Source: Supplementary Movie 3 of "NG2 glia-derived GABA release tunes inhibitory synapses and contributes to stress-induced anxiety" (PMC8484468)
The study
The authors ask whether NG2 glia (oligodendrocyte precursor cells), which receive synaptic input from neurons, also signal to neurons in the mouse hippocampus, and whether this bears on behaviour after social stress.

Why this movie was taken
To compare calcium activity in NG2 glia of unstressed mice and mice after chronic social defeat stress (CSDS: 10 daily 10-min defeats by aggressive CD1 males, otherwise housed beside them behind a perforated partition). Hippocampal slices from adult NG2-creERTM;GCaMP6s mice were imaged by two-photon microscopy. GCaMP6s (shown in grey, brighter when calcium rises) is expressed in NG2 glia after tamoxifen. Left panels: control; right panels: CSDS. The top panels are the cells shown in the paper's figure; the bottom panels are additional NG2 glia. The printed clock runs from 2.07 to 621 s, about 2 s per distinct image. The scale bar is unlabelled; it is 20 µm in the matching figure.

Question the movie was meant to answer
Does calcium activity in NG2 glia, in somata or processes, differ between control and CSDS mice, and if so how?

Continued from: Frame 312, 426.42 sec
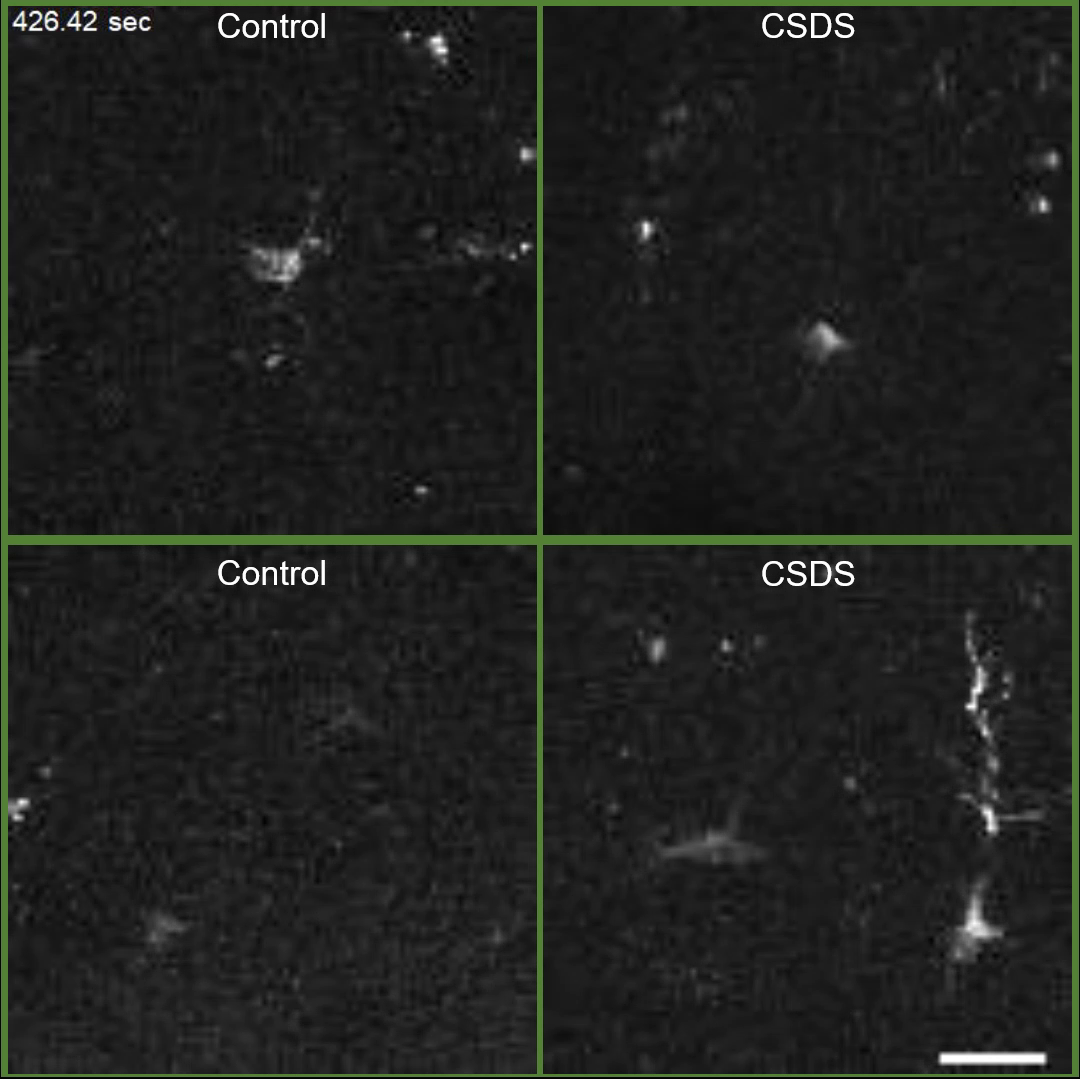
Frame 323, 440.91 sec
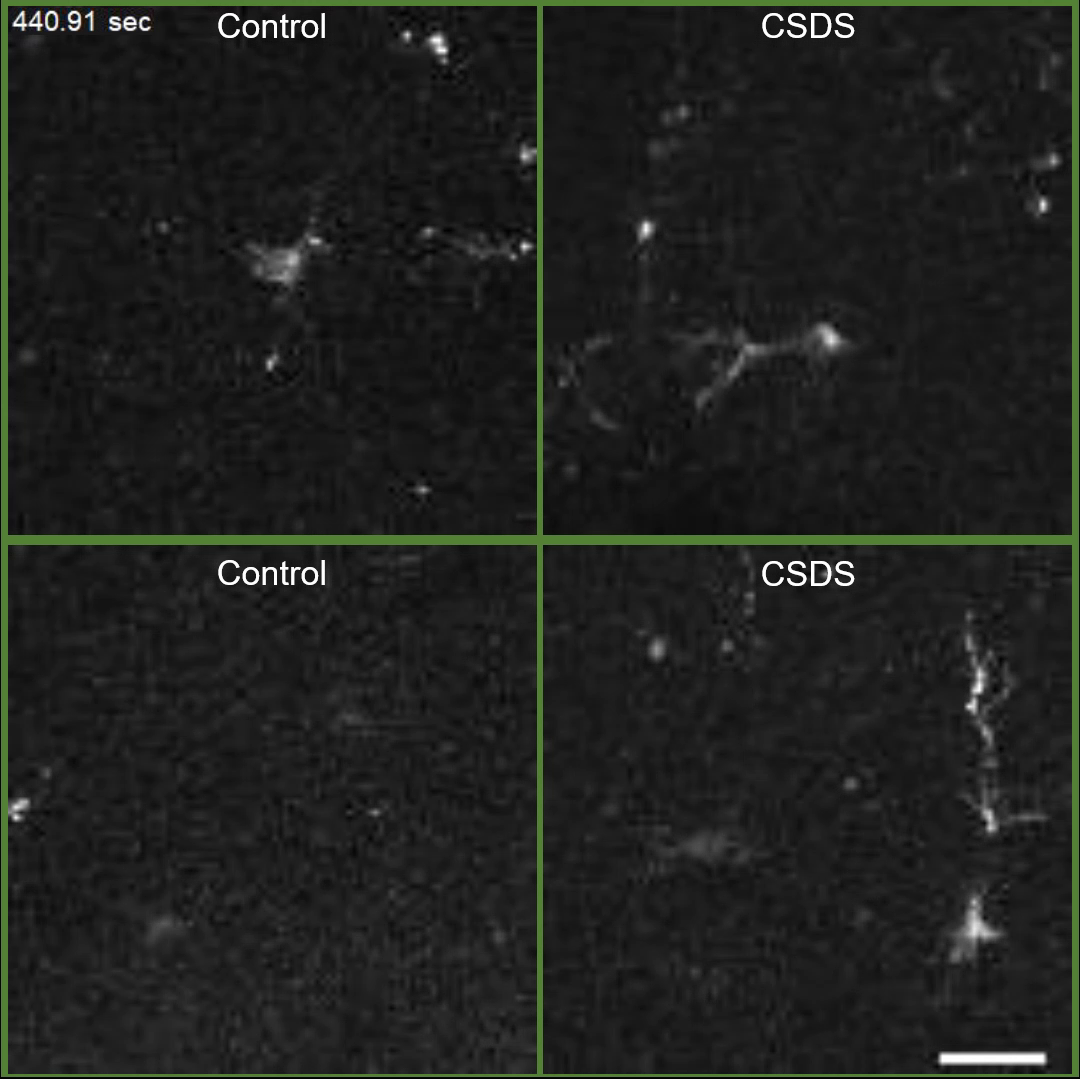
The upper CSDS cell raises calcium across a wide, branching part of its arbor, beginning at more than one place. After faint, brief activity near a mid-arbor twig at 430–432 s, a distal stretch about 45 µm from the soma is clear at 434.7 s. By 436.8 s a thin process running from near the soma out to almost 30 µm is faintly lit. Its lower fork follows at 439 s, and by 441 s parent process and twigs are bright and continuous with the soma, while the distal arc has extended. The distal site therefore leads, but within the proximal part calcium appears in the parent process before the lower twig, running outward. With about 10 µm between arc and fork staying dark, two separately triggered sites fit better than one inward wave, though a fast signal through the dim gap remains possible. The soma shows no matching surge.

The lower right CSDS cell still holds calcium in its trunk, over 50 s after onset, with the link to the soma dark. The left cell's soma and ascending process fade. The upper control cell briefly regains a thin descending process, and a lower control segment a few micrometres long stays lit.

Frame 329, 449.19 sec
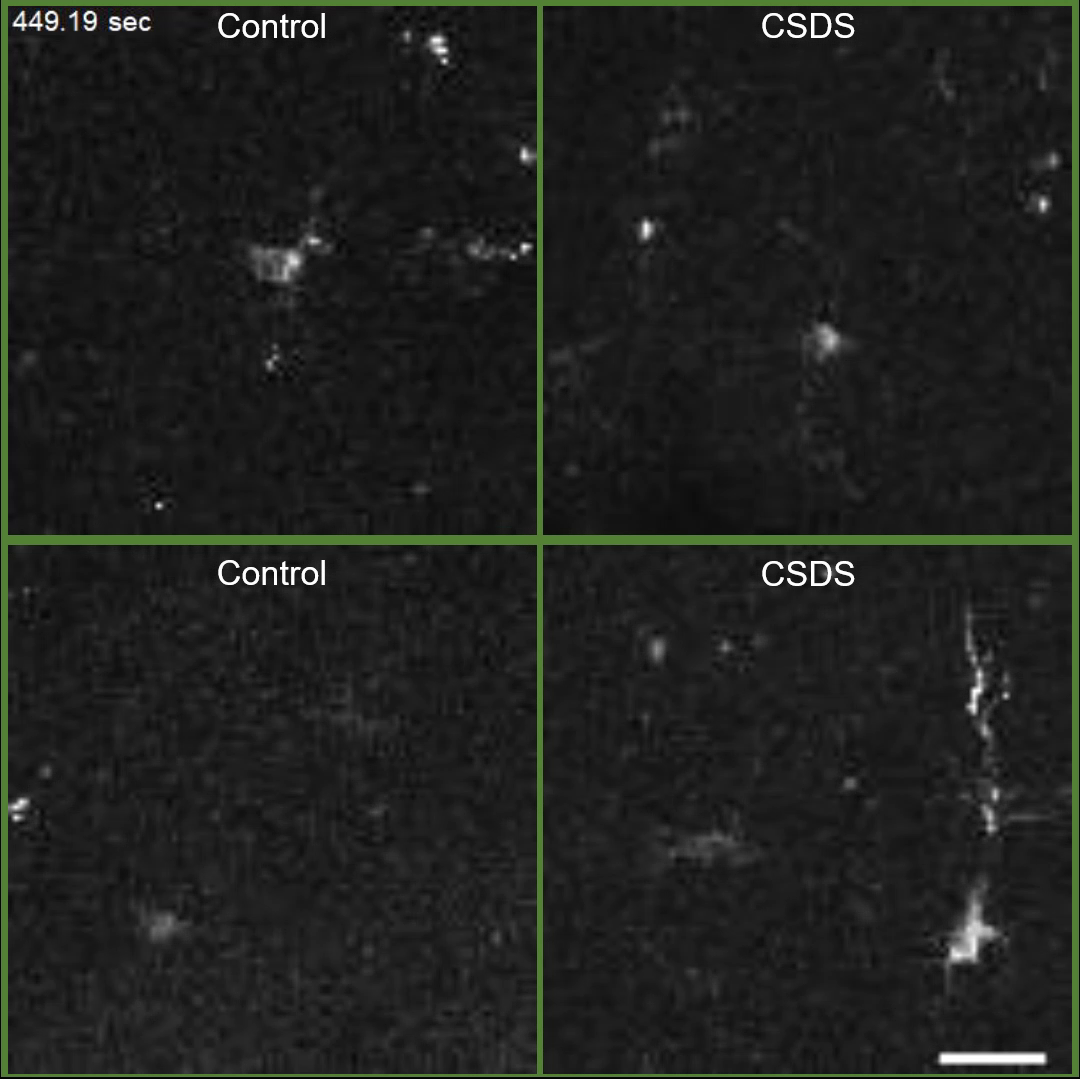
The upper CSDS cell clears the calcium from its wide arbor in stages while other processes light up. The proximal fork loses one twig by 443 s, dims throughout by 445 s and is dark by 449 s. The distal arc, first to rise, outlasts it and is nearly gone only at 449 s. This different timing across an unlit gap favours two separately regulated sites, though a sustained distal source remains possible. A segment about 10 µm long on another side of the soma flares at 445 s and fades within 4 s, and a faint descending process emerges from 447 s. Activity thus shifts between branches without a matching somatic surge.

In the lower right CSDS cell, calcium now rises abruptly in the soma itself: the lobe far from the branch nearly doubles in brightness between 447 and 449 s, while the node and lateral twig weaken and the link stays dark. Somatic entry or store release is therefore more likely than fresh spread along that link. The distal trunk remains lit over 60 s after onset.

The upper control cell's descending process shows briefly at 445–447 s. One lower control soma brightens by about a quarter at 449 s, its clearest rise since its early transient near 70 s.

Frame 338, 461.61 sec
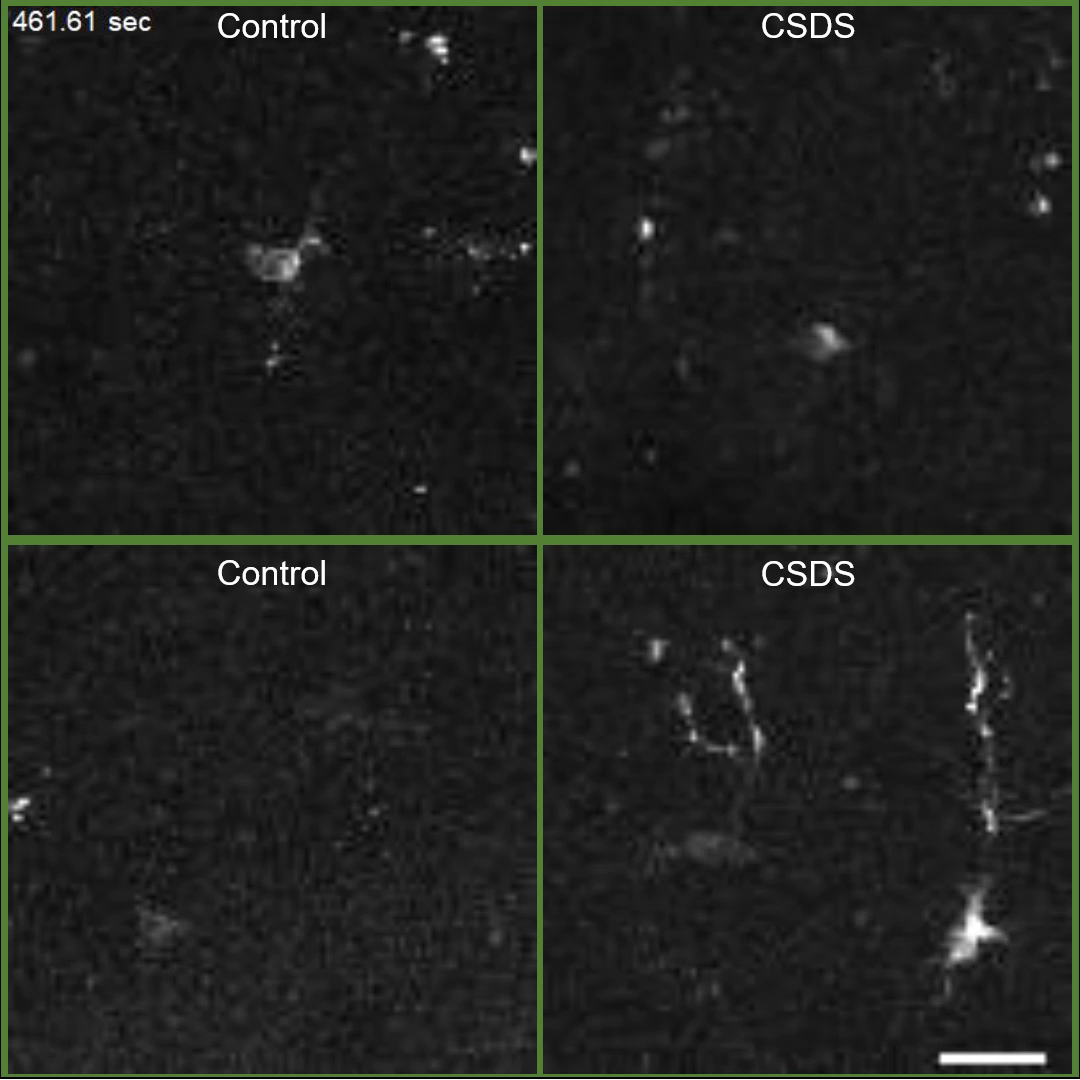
The lower left CSDS cell now joins in, with a fast calcium rise across a forked stretch of its arbor. At 459.5 s the fork is dark; by 461.6 s two arms, together about 35 µm long, are lit and joined near their base. A faint thread runs from there toward the left cell's soma, some 15–20 µm away, so the branch probably belongs to that cell. Both arms filling within 2 s fits fast regenerative channel opening or store release, or one input reaching both, though the order within the fork is unresolved. The soma shows no surge.

The lower right cell's somatic calcium peaks at 455–457 s and is already falling by 461.6 s, all while the link to the node stays dark, which supports a somatic source. Its trunk remains lit over 75 s after onset, so the neighbouring cell's event came on its own schedule.

The upper CSDS cell is nearly quiet, its descending process gone by 451 s and only a short, weak distal segment lit around 455 s. Control cells show only faint process spots and dim somata.

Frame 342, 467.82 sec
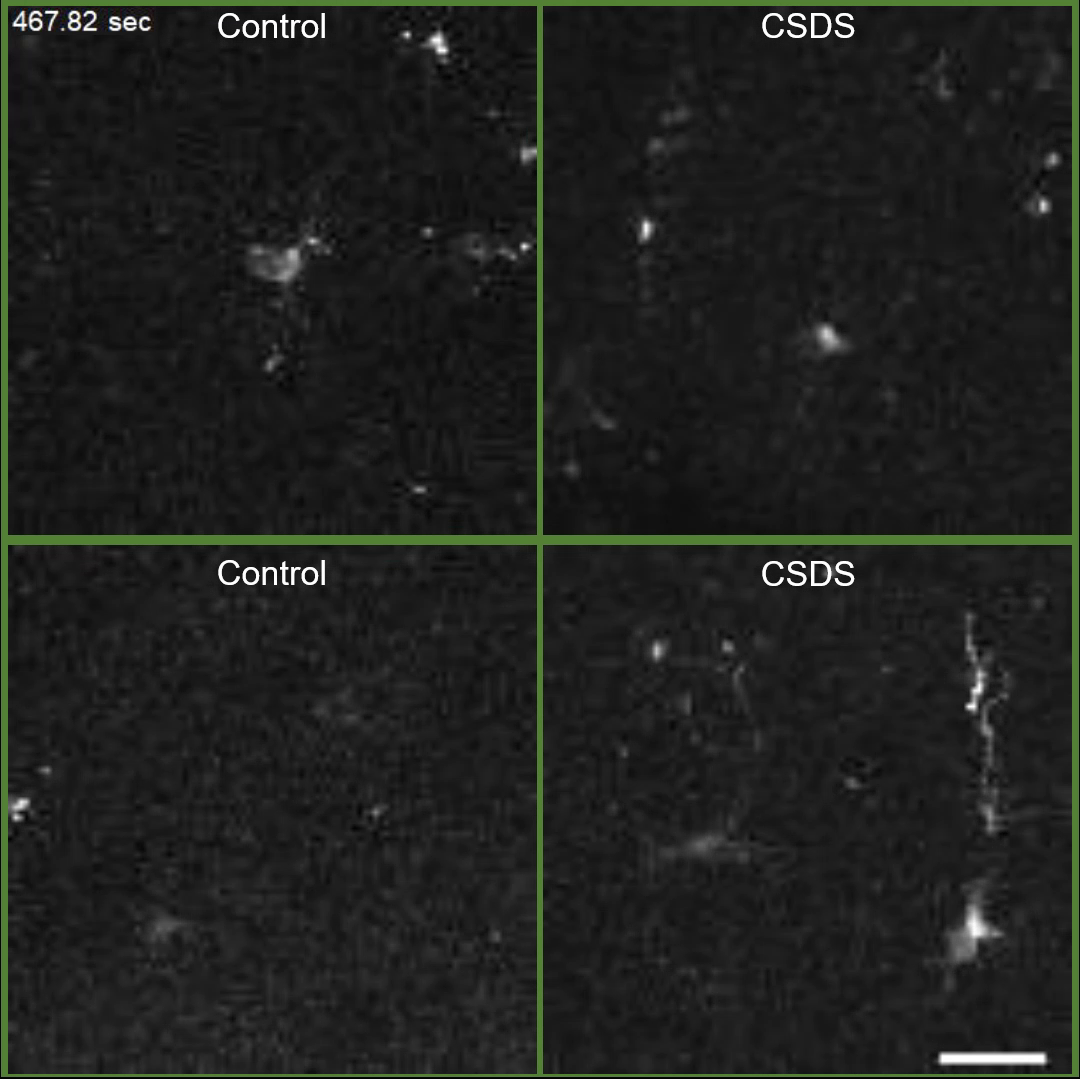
The lower left CSDS cell completes a brief branch transient. By 463.7 s, calcium has extended beyond the two lit arms in both directions, outward into several terminal twigs and inward along the stem toward the soma. This strengthens the case that the fork belongs to that cell, and fits initiation within the fork followed by regenerative spread, though delayed twig responses are possible. The arms are already dimming as the twigs light, everything weakens by 465.8 s, and only traces remain at 467.8 s. The soma shows no comparable surge; its slightly clearer outline at the end could be a small rise or focus change.

The lower right cell still holds calcium in its trunk, now over 80 s after onset, although its soma has returned almost to its earlier level and its lateral twig is dim. Soma and trunk thus clear on different schedules. Because its neighbour clears in about 6 s, slow GCaMP6s decay cannot explain that plateau; calcium supply probably continues there.

In the upper CSDS field, a faint short segment about 40 µm from the soma appears from 465.8 s, possibly distal arbor. Control cells show no branch-wide event.

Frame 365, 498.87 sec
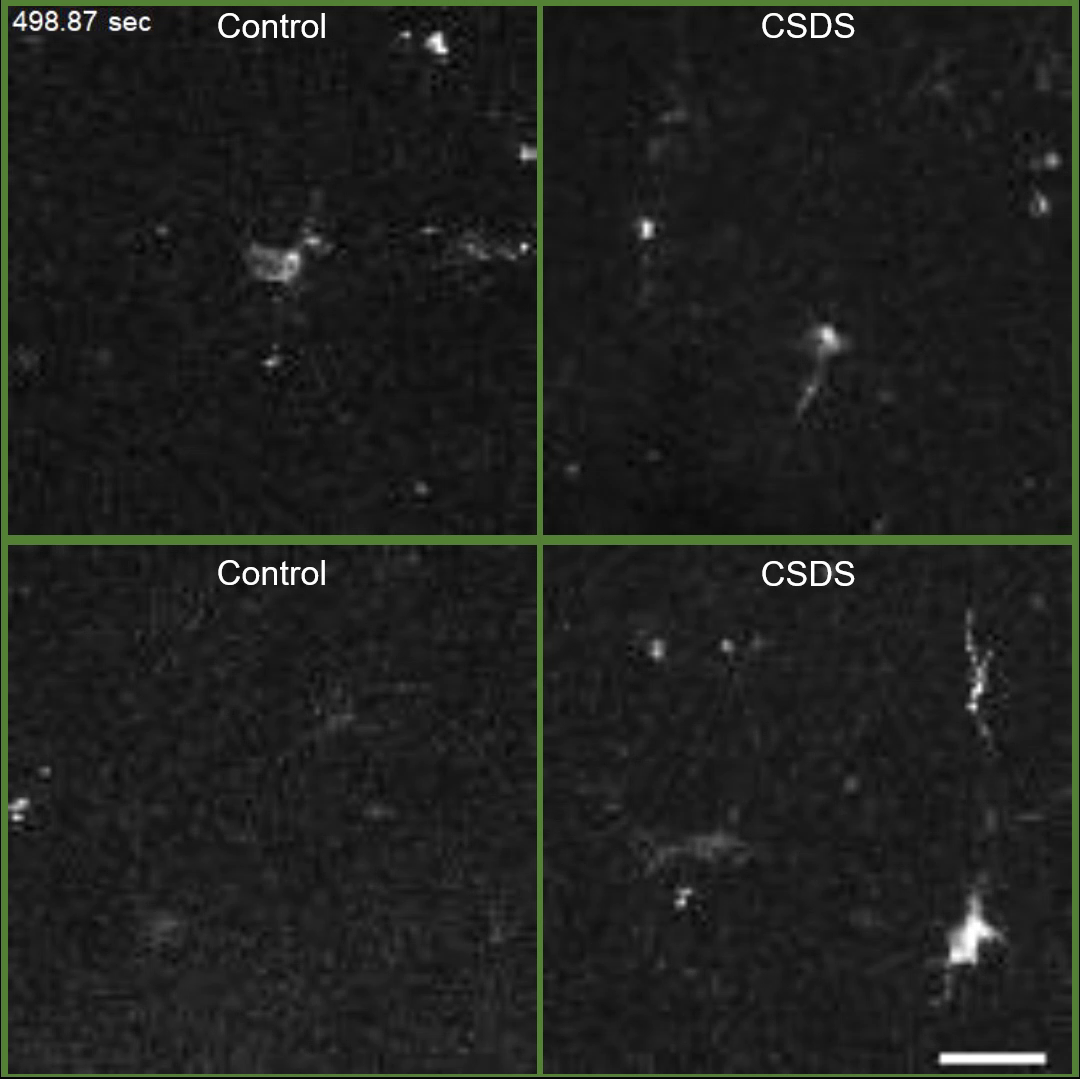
The lower right CSDS cell separates its somatic calcium from its branch calcium. Its trunk loses signal from the node end outward, so by 482 s mainly the distal twigs remain lit, and they persist at 499 s, nearly 115 s after onset. The most enduring supply is therefore probably distal. The soma, near its earlier level in the mid-470s, then rises a second time, abruptly at 495 s and more strongly by 499 s, again most in the lobe far from the branch. The link is dark, which favours repeated somatic entry or store release over spread from the trunk.

The lower left cell activates a different branch. A stretch of 15–20 µm is faintly lit at 482 s and bright at 484 s, with the terminal twigs following at 486 s, an outward sequence; it fades, flickers back near 495 s and is then quiet. Spots near its soma follow at 499 s.

The upper CSDS cell fires several branches in turn: a process below the soma near 478 s, another building from its far end toward the soma by 482 s, then a descending process about 12 µm long at 499 s, without a somatic surge. Control cells show only weak flicker.

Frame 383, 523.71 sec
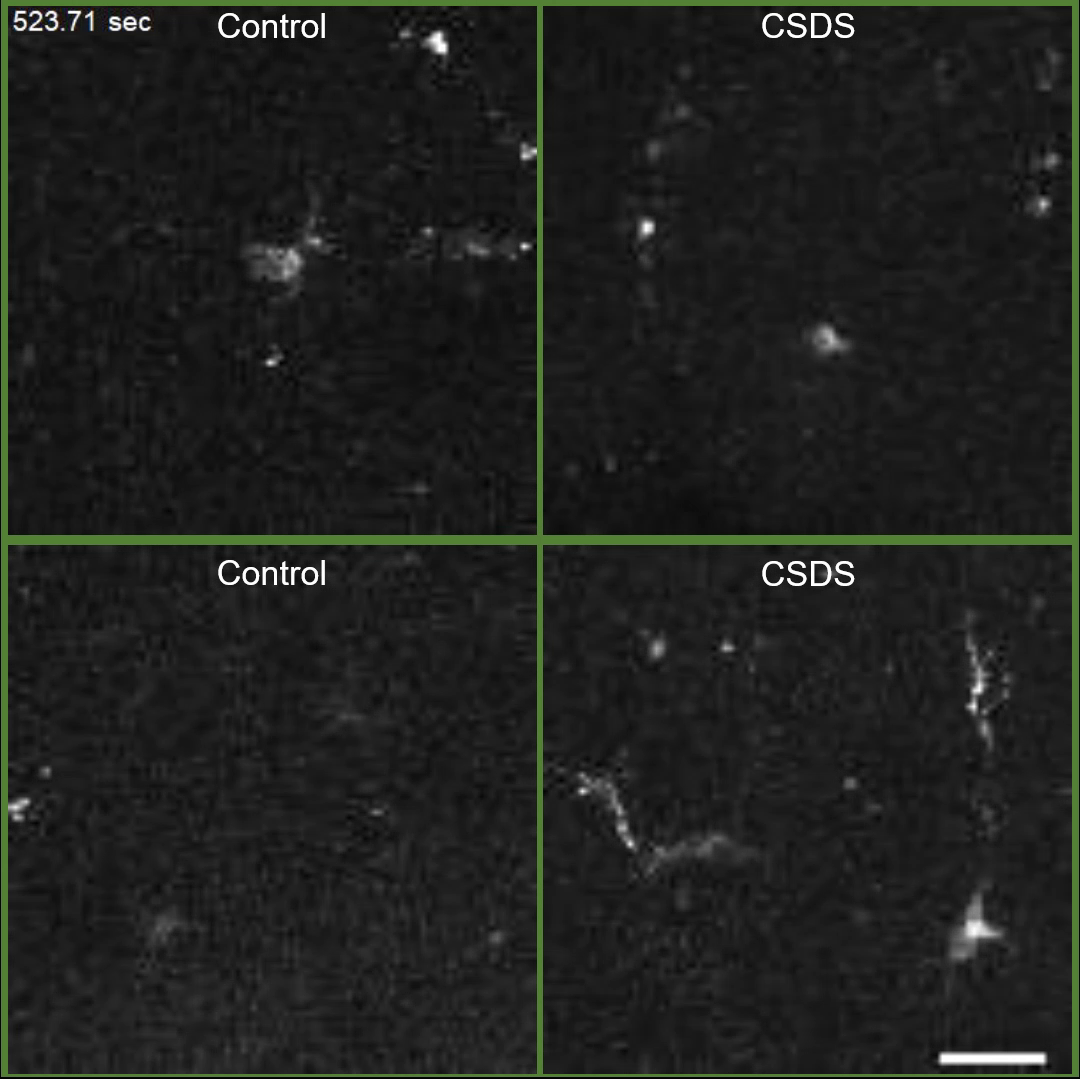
The lower right CSDS cell now clears calcium from its soma while keeping it in its distal branch. The soma stays strongly lit to about 513 s, then dims, and is near its earlier level by 523.7 s. The distal trunk remains bright nearly 140 s after onset, and from about 505 s the middle of the trunk and its fine side twigs partly relight, with the link mostly dark. Having risen and fallen on separate schedules, soma and branch probably have separately regulated calcium supplies, and the trunk's supply is being renewed.

The lower left cell loses its spots near the soma by about 507 s, and its soma brightens by about a third for a few seconds near 511 s. A small tuft on its opposite branch, the site active around 257 s, lights at 515–520 s and fades. Calcium then rises in the lateral process: a short inner stretch at 517.5 s, most of its length at 519.6 s, and a bright, beaded 25 µm by 523.7 s. This order points to a start in the inner part with outward spread; the soma shows no matching surge.

The upper CSDS cell clears its descending process by 503 s and then shows only a small spot below the soma at 507–515 s. The upper control cell's thin ascending processes appear weakly at 511–520 s, so control arbors still signal, but faintly.

